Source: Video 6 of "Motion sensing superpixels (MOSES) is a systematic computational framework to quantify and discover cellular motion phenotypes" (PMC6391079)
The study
The authors develop software to measure cell motion in time-lapse films and test it on pairs of human epithelial cell populations, used to model the junction between squamous and columnar epithelium in the esophagus.

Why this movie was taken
It shows one representative film of each cell pairing tested in medium with 5% fetal bovine serum. Two populations, one dyed green (G) and one red (R) with CellTracker dyes, were seeded on either side of a 500 µm divider, which was removed before filming. The dyes mark which population a cell came from. Lines: EPC2 (normal squamous esophagus), CP-A (Barrett's esophagus, columnar properties), OE33 (esophageal adenocarcinoma), AGS (gastric adenocarcinoma). Seven labelled panels. Top: CP-A:CP-A, EPC2:CP-A, CP-A:OE33, EPC2:EPC2. Bottom: EPC2:OE33, EPC2:AGS, OE33:OE33. One image per hour; clocks start at 0 h and run to 144 h, except CP-A:OE33, which appears to stop at about 96 h and has a longer scale bar (higher magnification). Scale bars 500 µm.

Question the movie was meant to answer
How do the two populations in each pairing move over time, and how do they behave towards each other?

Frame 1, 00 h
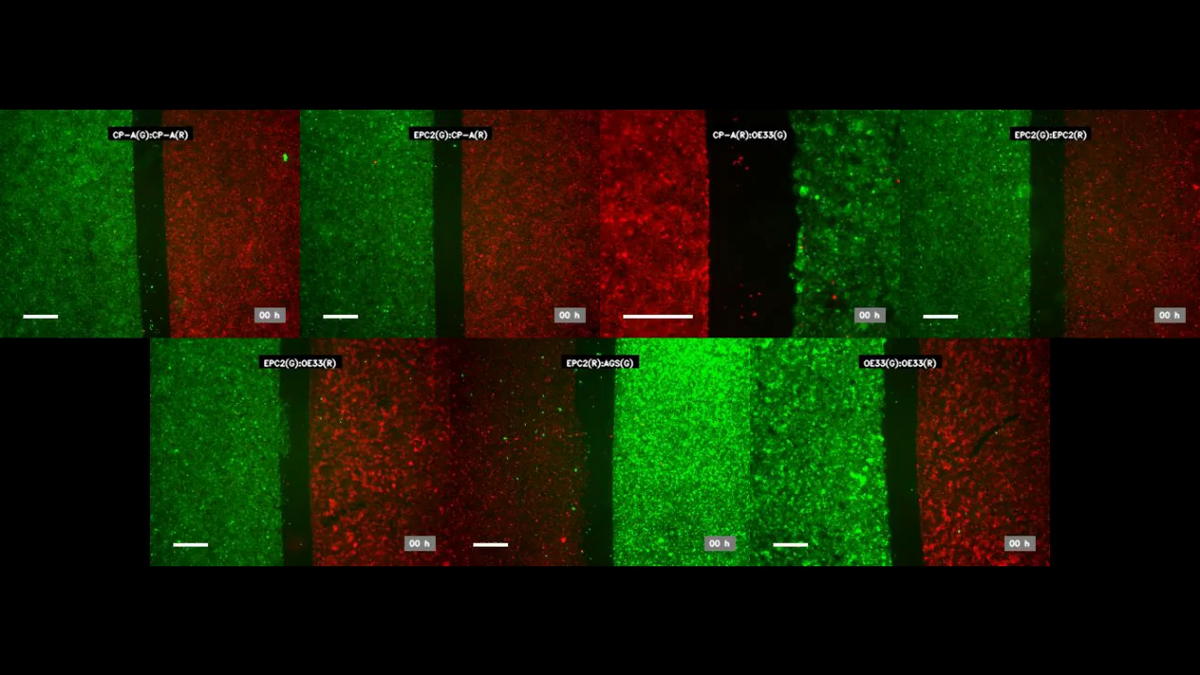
Each panel holds two human epithelial sheets that face each other across a cell-free strip, a stripped-down model of the junction where squamous esophagus meets columnar epithelium. Epithelial cells hold together through cadherin-based junctions and anchor to the substrate through integrins. When a barrier is lifted, cells at the new free edge typically extend Rac-driven lamellipodia and pull followers along, so the sheet advances as a unit until contact with another sheet restrains it. The experiment asks what happens after contact: whether normal, Barrett's and cancer cells stop, push one another or intermix. The same-line pairings serve as controls. CellTracker dye marks origin only, and it dilutes as cells divide.

At 0 h the sheets have not met. Their margins are still nearly straight, as the divider left them, and the strip holds only scattered cells or debris. CP-A and EPC2 mostly form even, near-continuous layers. OE33 is patchier, with bright clusters, dark spaces and a more ragged edge facing CP-A, probably reflecting uneven packing or dye uptake. AGS looks densely packed, whereas its EPC2 partner is faintly labelled and speckled with AGS-dyed spots, probably stray cells carried over at seeding, so that pairing may not start evenly matched.

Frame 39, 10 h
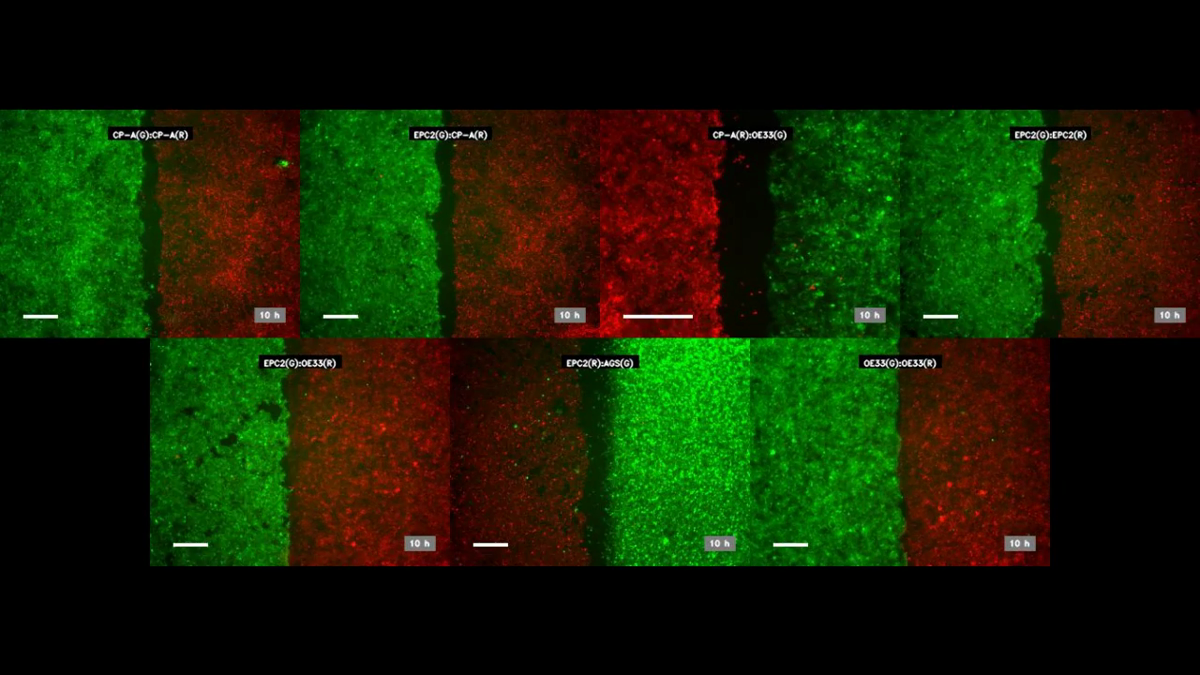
All the sheets except AGS are now clearly migrating into the free strip, and OE33 is the fastest. Where OE33 faces EPC2 it has crossed most of the gap and is almost touching, having visibly advanced by 3 h while EPC2 had barely moved. OE33 against itself has nearly closed too. Its clusters have evened out and a crack within one sheet has healed, so the initial patchiness was probably mostly clumped cells that have since spread.

CP-A and EPC2 start more slowly, then roughly halve their gaps in the CP-A:CP-A, EPC2:CP-A and EPC2:EPC2 pairings. EPC2 margins become lobed, probably as some edge cells pull ahead of their neighbours. Holes open inside EPC2 sheets from about 5 h. Many reseal, but a string of them persists in the sheet facing OE33, consistent with traction or contraction outstripping cell-cell adhesion.

AGS hardly advances and its margin turns diffuse as single cells stray into the strip, perhaps because its cells cohere poorly: AGS carries a CDH1 (E-cadherin gene) mutation and forms reduced cell-cell junctions (PMC5340252).

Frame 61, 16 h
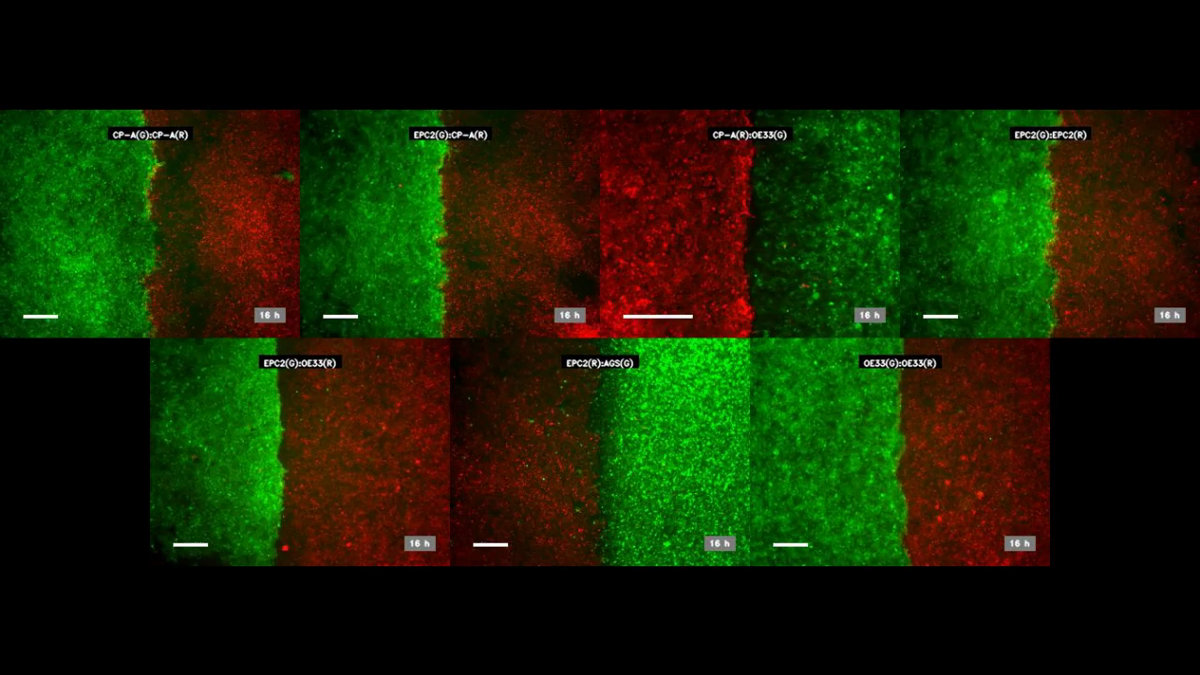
Contact is now replacing free-edge migration. OE33 against itself and against EPC2 meet first, by about 12 h. The CP-A and EPC2 pairings follow near 13 h, and CP-A reaches OE33 only around 16 h. There CP-A covers more of the remaining gap than the sparse OE33 sheet, so OE33 is not always faster, as I implied earlier.

After contact, OE33 keeps advancing and displaces EPC2 by roughly 100 µm, while EPC2 cells farther back still stream toward the border at up to 50 µm/h. EPC2 dye concentrates beside the border and its holes close, so squamous cells are probably being crowded between their own forward flow and OE33's push. In the CP-A:CP-A, EPC2:CP-A and EPC2:EPC2 pairings the border stays nearly in place, with a thin fringe of both dyes suggesting local overlap or interdigitation rather than wide mixing. CP-A cells thin out behind some fronts, probably stretched by edge traction.

EPC2 does most of the work of closing its gap with AGS, advancing about 100-250 µm. The dense AGS front hardly moves and sends only loose cells into the strip, which is still open in places.

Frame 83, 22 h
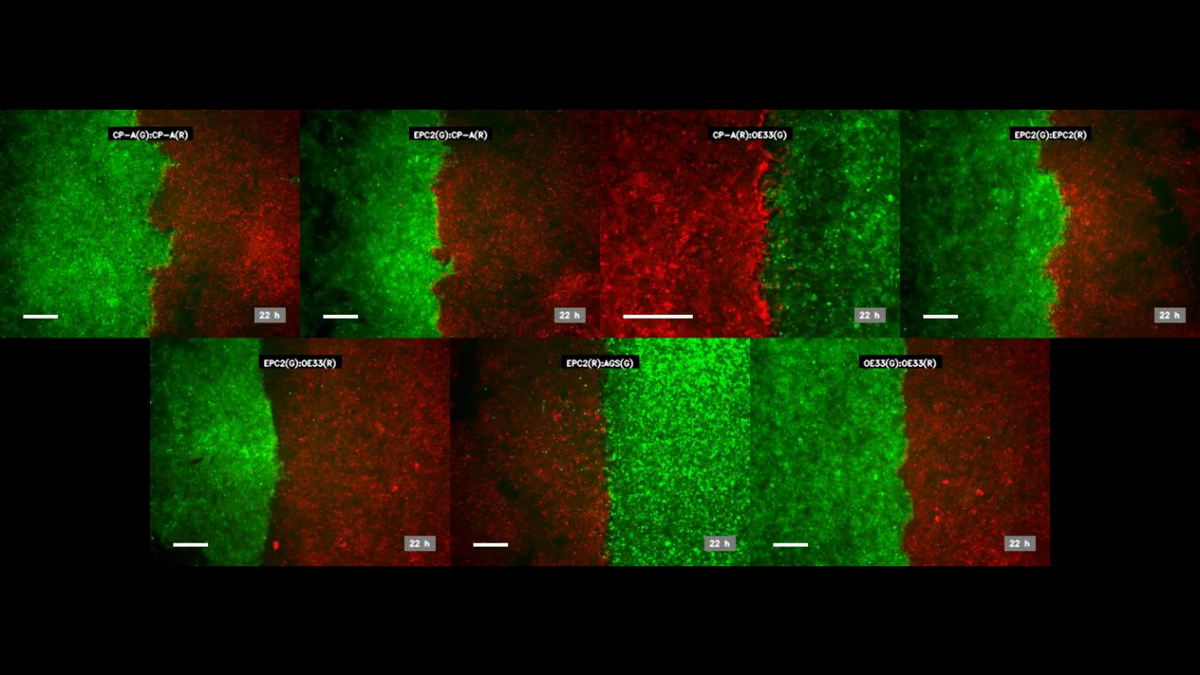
The sheets are now competing for space, and the outcome depends on the partner. OE33 keeps displacing EPC2, but unevenly: EPC2 holds its ground mid-border, where its dye is brightest, and gives up roughly 200 µm toward both ends. The border stays sharp and bows smoothly, probably because crowded, cohesive EPC2 cells resist locally.

CP-A moves about 100 µm toward OE33 and sends short fingers into it, with small dye-bearing fragments or cells beyond the edge. Contact there looks clear only by 18-19 h, later than I said. OE33 is therefore not intrinsically dominant; its sparse packing here may offer little resistance.

In CP-A:CP-A and EPC2:EPC2, lobes push a few hundred micrometres across parts of the border, so contact has not frozen these sheets. EPC2:CP-A shifts slightly toward EPC2, whose outer sheet thins. OE33:OE33 stays nearly put, consistent with balanced forces.

EPC2 now meets AGS, whose diffuse margin has become a sharp border, perhaps as EPC2 pushes back or overlaps loose AGS cells.

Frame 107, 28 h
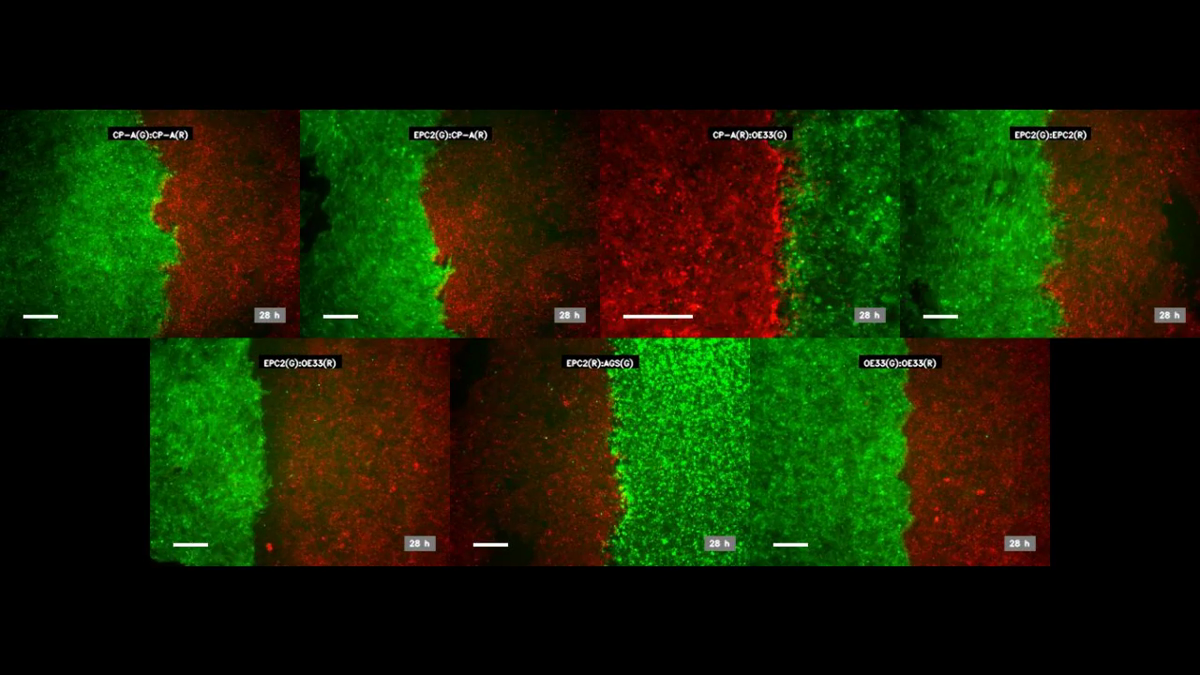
EPC2 sheets are reversing their flow. Until about 20 h their inner cells streamed toward the border; now EPC2 cells facing OE33, CP-A and AGS run outward, away from it, at roughly 40-60 µm/h. Ragged cell-free areas at the outer side of several EPC2 sheets, probably opened by the earlier forward flow, give them somewhere to spread. Against OE33, EPC2 loses the mid-border bulge: the border retreats there by about 200 µm and straightens, while the concentrated dye evens out. OE33 follows at only about 10 µm/h, so this looks like crowded EPC2 relaxing outward as much as being pushed. Small EPC2 spikes point into OE33, probably edge cells probing or lagging behind.

Facing AGS, EPC2's front still gains, with a lobe of roughly 250 µm and both dyes mingled at its edge, consistent with loosely joined AGS yielding or being overlapped.

EPC2:CP-A tilts, with CP-A gaining at one end and EPC2 at the other. CP-A gains another 100 µm or so on OE33 behind a broader mixed fringe. EPC2:EPC2 flattens its large lobe. CP-A:CP-A keeps its lobes, but one end of its border shifts about 200 µm. OE33:OE33 stays balanced.

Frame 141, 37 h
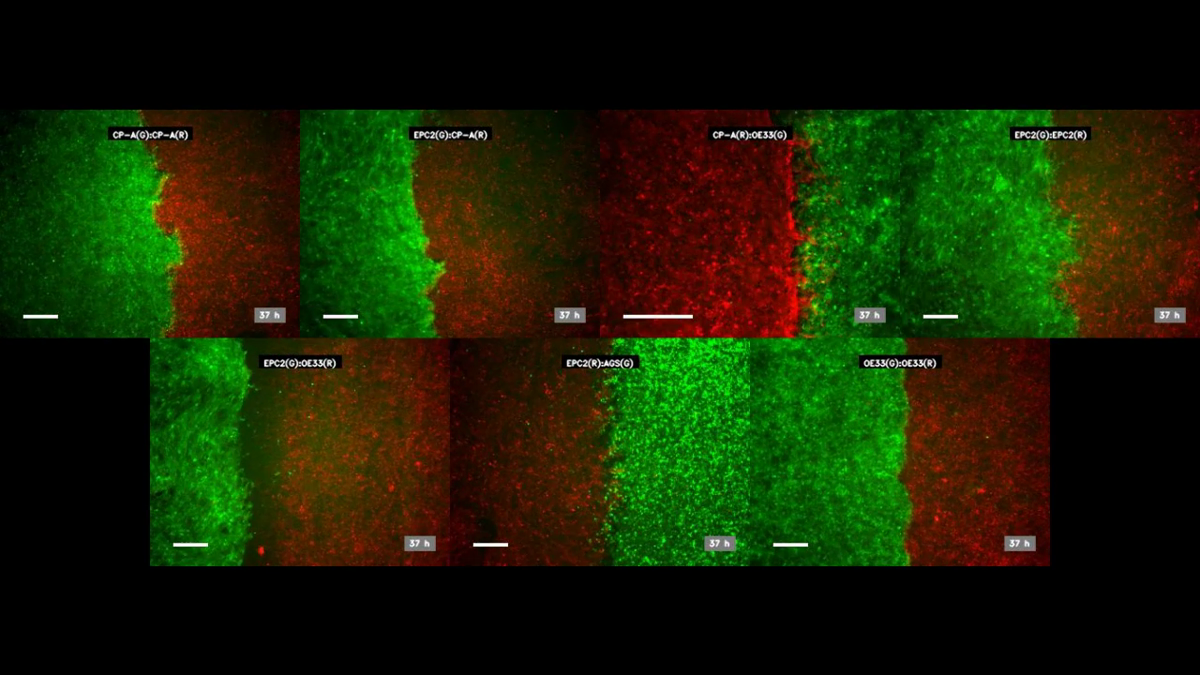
EPC2 sheets keep flowing outward and reseal themselves as they lose ground. Their outer cell-free areas have closed or nearly so by 37 h, so these were temporary tears, refilled at least partly by this flow, with spreading and division possibly helping.

The EPC2 margin facing OE33 recedes about another 250 µm across a fairly straight border. EPC2 cells travel at roughly 15-50 µm/h and the OE33 cells behind them at only 10-15, so OE33 may be taking ground that EPC2 vacates as well as pushing. Scattered EPC2-dyed specks stay behind, perhaps stranded cells or debris. CP-A also gains roughly 150-200 µm on EPC2, replacing the earlier tilt with a more uniform shift. The EPC2 lobe facing AGS has mostly been undone, leaving mixed dyes at the margin, so that advance was not lasting dominance.

CP-A moves about 100 µm farther into OE33, its dense front preceded by longer strands threading between OE33 cells. In EPC2:EPC2 one end of the border shifts by about 300 µm, showing that matched sheets still fluctuate, whereas CP-A:CP-A and OE33:OE33 stay nearly balanced.

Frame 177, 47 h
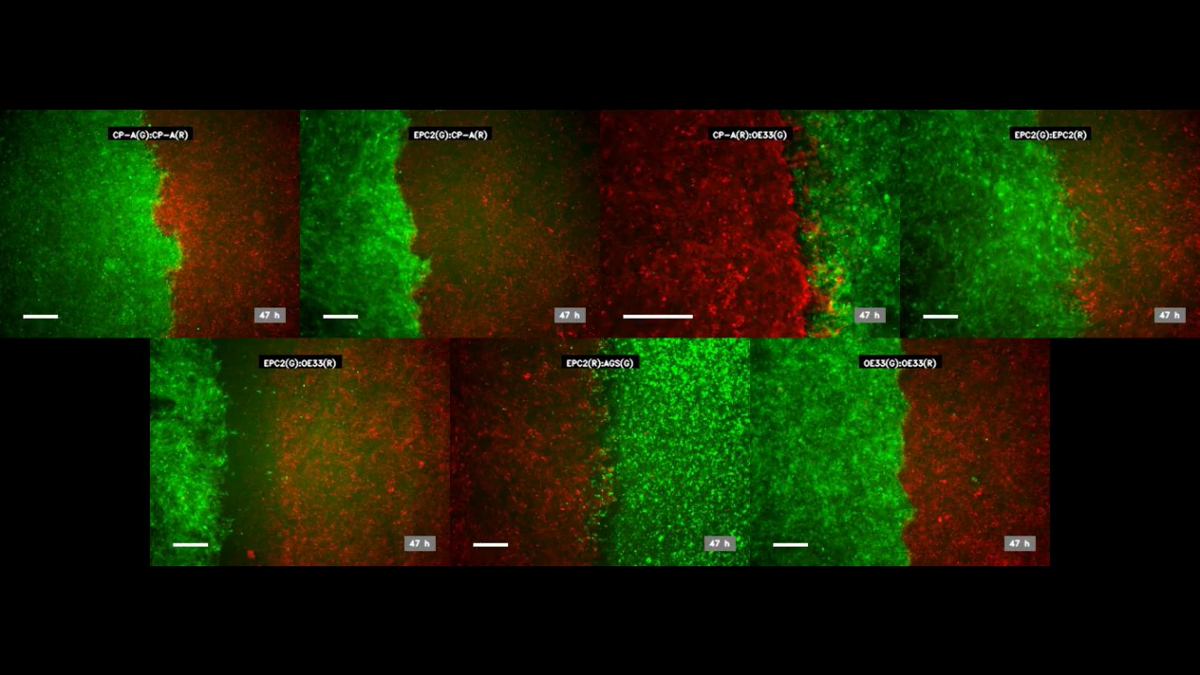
EPC2 facing OE33 is being stretched as it leaves. Its margin recedes about 300 µm and turns spiky while a hole reopens inside the sheet. Outer EPC2 cells move away at about 45 µm/h and those nearer the margin at 30 or less, a mismatch that would pull the sheet apart. OE33 follows at only about 10 µm/h, so the dim zone beside EPC2 widens to roughly 700 µm. It probably holds spread or divided OE33 cells with diluted dye, and EPC2-dyed specks remain scattered there.

CP-A takes another 150-250 µm from EPC2 behind a coherent, lobed border. CP-A cells near the border move with it, while those deeper in the sheet move the opposite way at about 20 µm/h. The CP-A layer is thus expanding from within, probably by spreading and perhaps by division, rather than sliding forward as a block. Against OE33, CP-A gains under 100 µm at one end and nothing at the other; mixed dyes concentrate at the gaining end, suggesting interdigitation or overlap.

In EPC2:EPC2 one sheet gains about 150 µm along much of a looser mixed fringe. AGS takes back about 100 µm from EPC2; its signal fades, probably through dye dilution. CP-A:CP-A and OE33:OE33 remain balanced.

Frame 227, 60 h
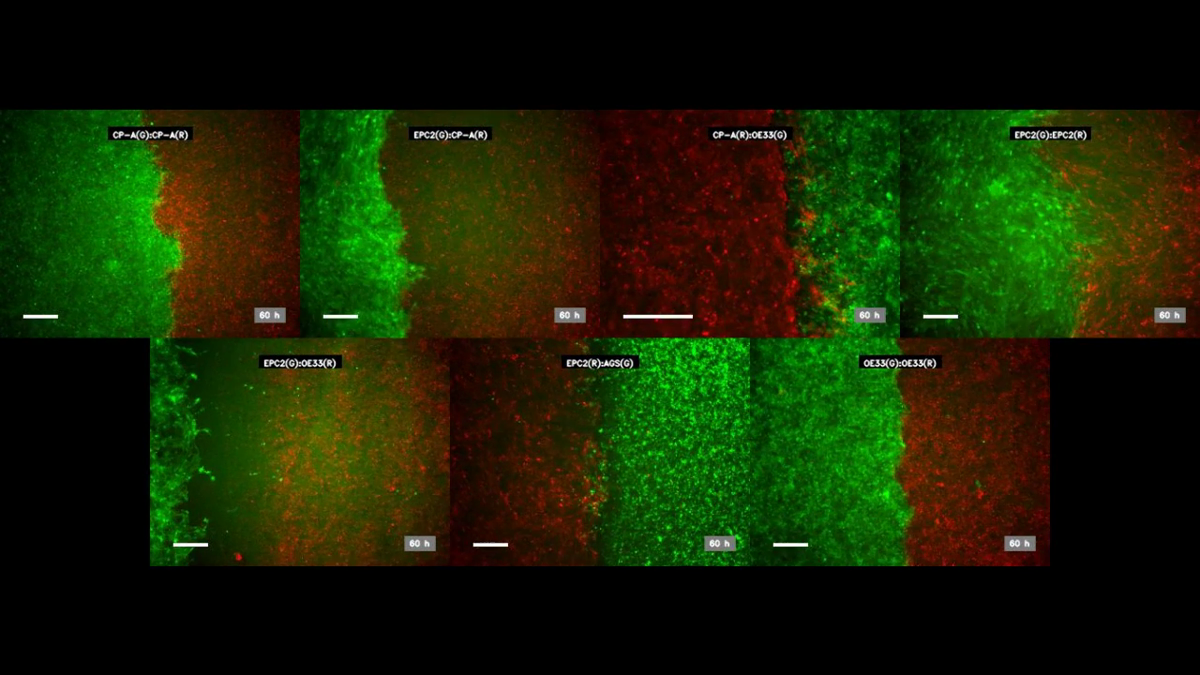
EPC2 keeps losing ground to OE33, and its edge is now coming apart. Its main margin recedes another 300-400 µm, leaving stretched, branched cells and thin strands that trail into the OE33 side, while the sheet behind becomes gappy. Traction and weakening cell-cell contacts probably both contribute. The dyed OE33 front advances about 100 µm and a bright OE33 cluster near the border about 190 µm, supporting active OE33 flow alongside EPC2's own, faster outward flow.

CP-A takes another 200-250 µm from EPC2 across a more intact border, although one EPC2 finger lags. Against OE33, CP-A has turned back: cells throughout its visible sheet move away at about 10 µm/h and the edge slips back some 60 µm, leaving strands among OE33 cells. OE33 hardly moves until the end of the interval, so this looks more like CP-A withdrawing than OE33 pushing.

EPC2:EPC2 cells become elongated and aligned near the mixed fringe, suggesting coordinated streaming without a clear winner. AGS regains roughly 100 µm on EPC2. CP-A:CP-A has come to rest: its dyed cells, moving about 5 µm/h at 48 h, are nearly motionless by 60 h, probably jammed by crowding. OE33:OE33 holds its border while its cells still shuffle.

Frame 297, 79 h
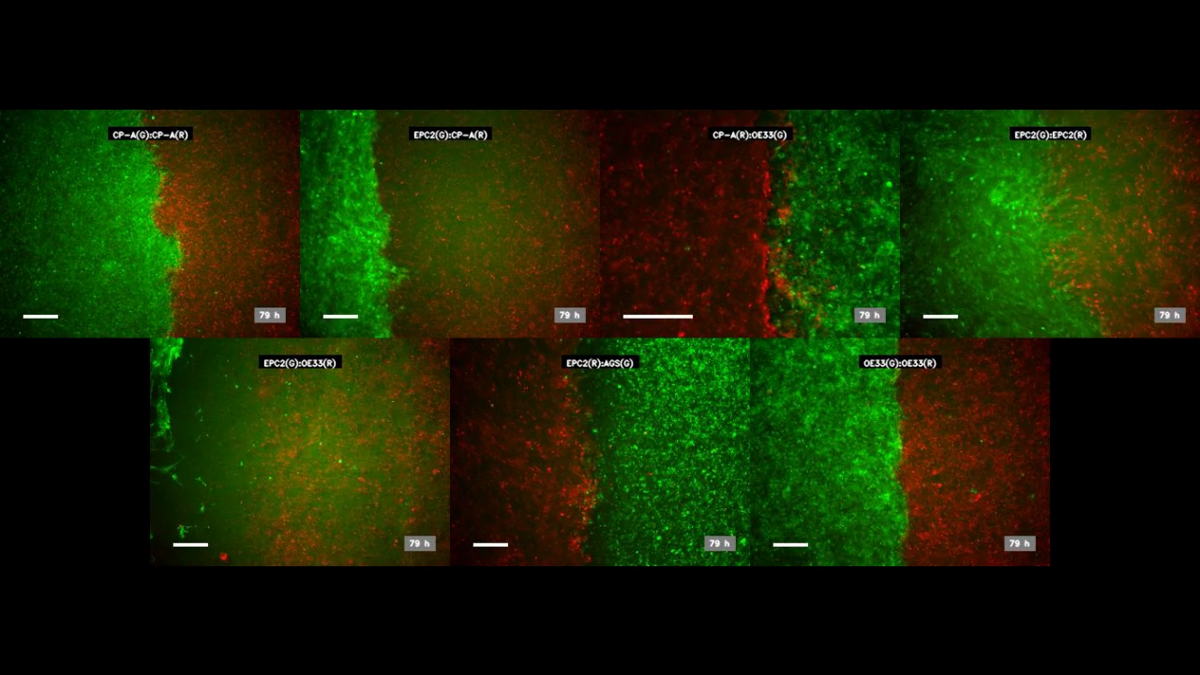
EPC2's sheet facing OE33 is now disintegrating. Its margin recedes several hundred micrometres, and by 79 h only a compact patch at one end and torn, branched strands remain in view. The cells have left the field or detached; dye loss alone would not produce such stretched shapes. The bright OE33 cluster keeps shifting toward EPC2, by about 220 µm, so OE33 keeps spreading into the vacated ground.

CP-A keeps withdrawing from OE33. Its sheet moves back at up to 11 µm/h, slowing late, and its main edge retreats about 100-200 µm and straightens. OE33 cells now follow at about half that speed. Since CP-A turned first, recoil or withdrawal of its sheet probably started the reversal, with OE33 then filling in or adding a push. Dye concentrates along CP-A's edge, perhaps a contractile boundary, while CP-A cells remain stranded among OE33.

CP-A takes a last 100-350 µm from EPC2, still as an intact front, then stops: the border and the cells on both sides are almost still by about 72-78 h. EPC2:EPC2 tilts, with a loss of about 300 µm at mid-border and a gain of similar size at one end. AGS gains slightly on EPC2, whose dye gathers at the border. CP-A:CP-A and OE33:OE33 remain balanced.

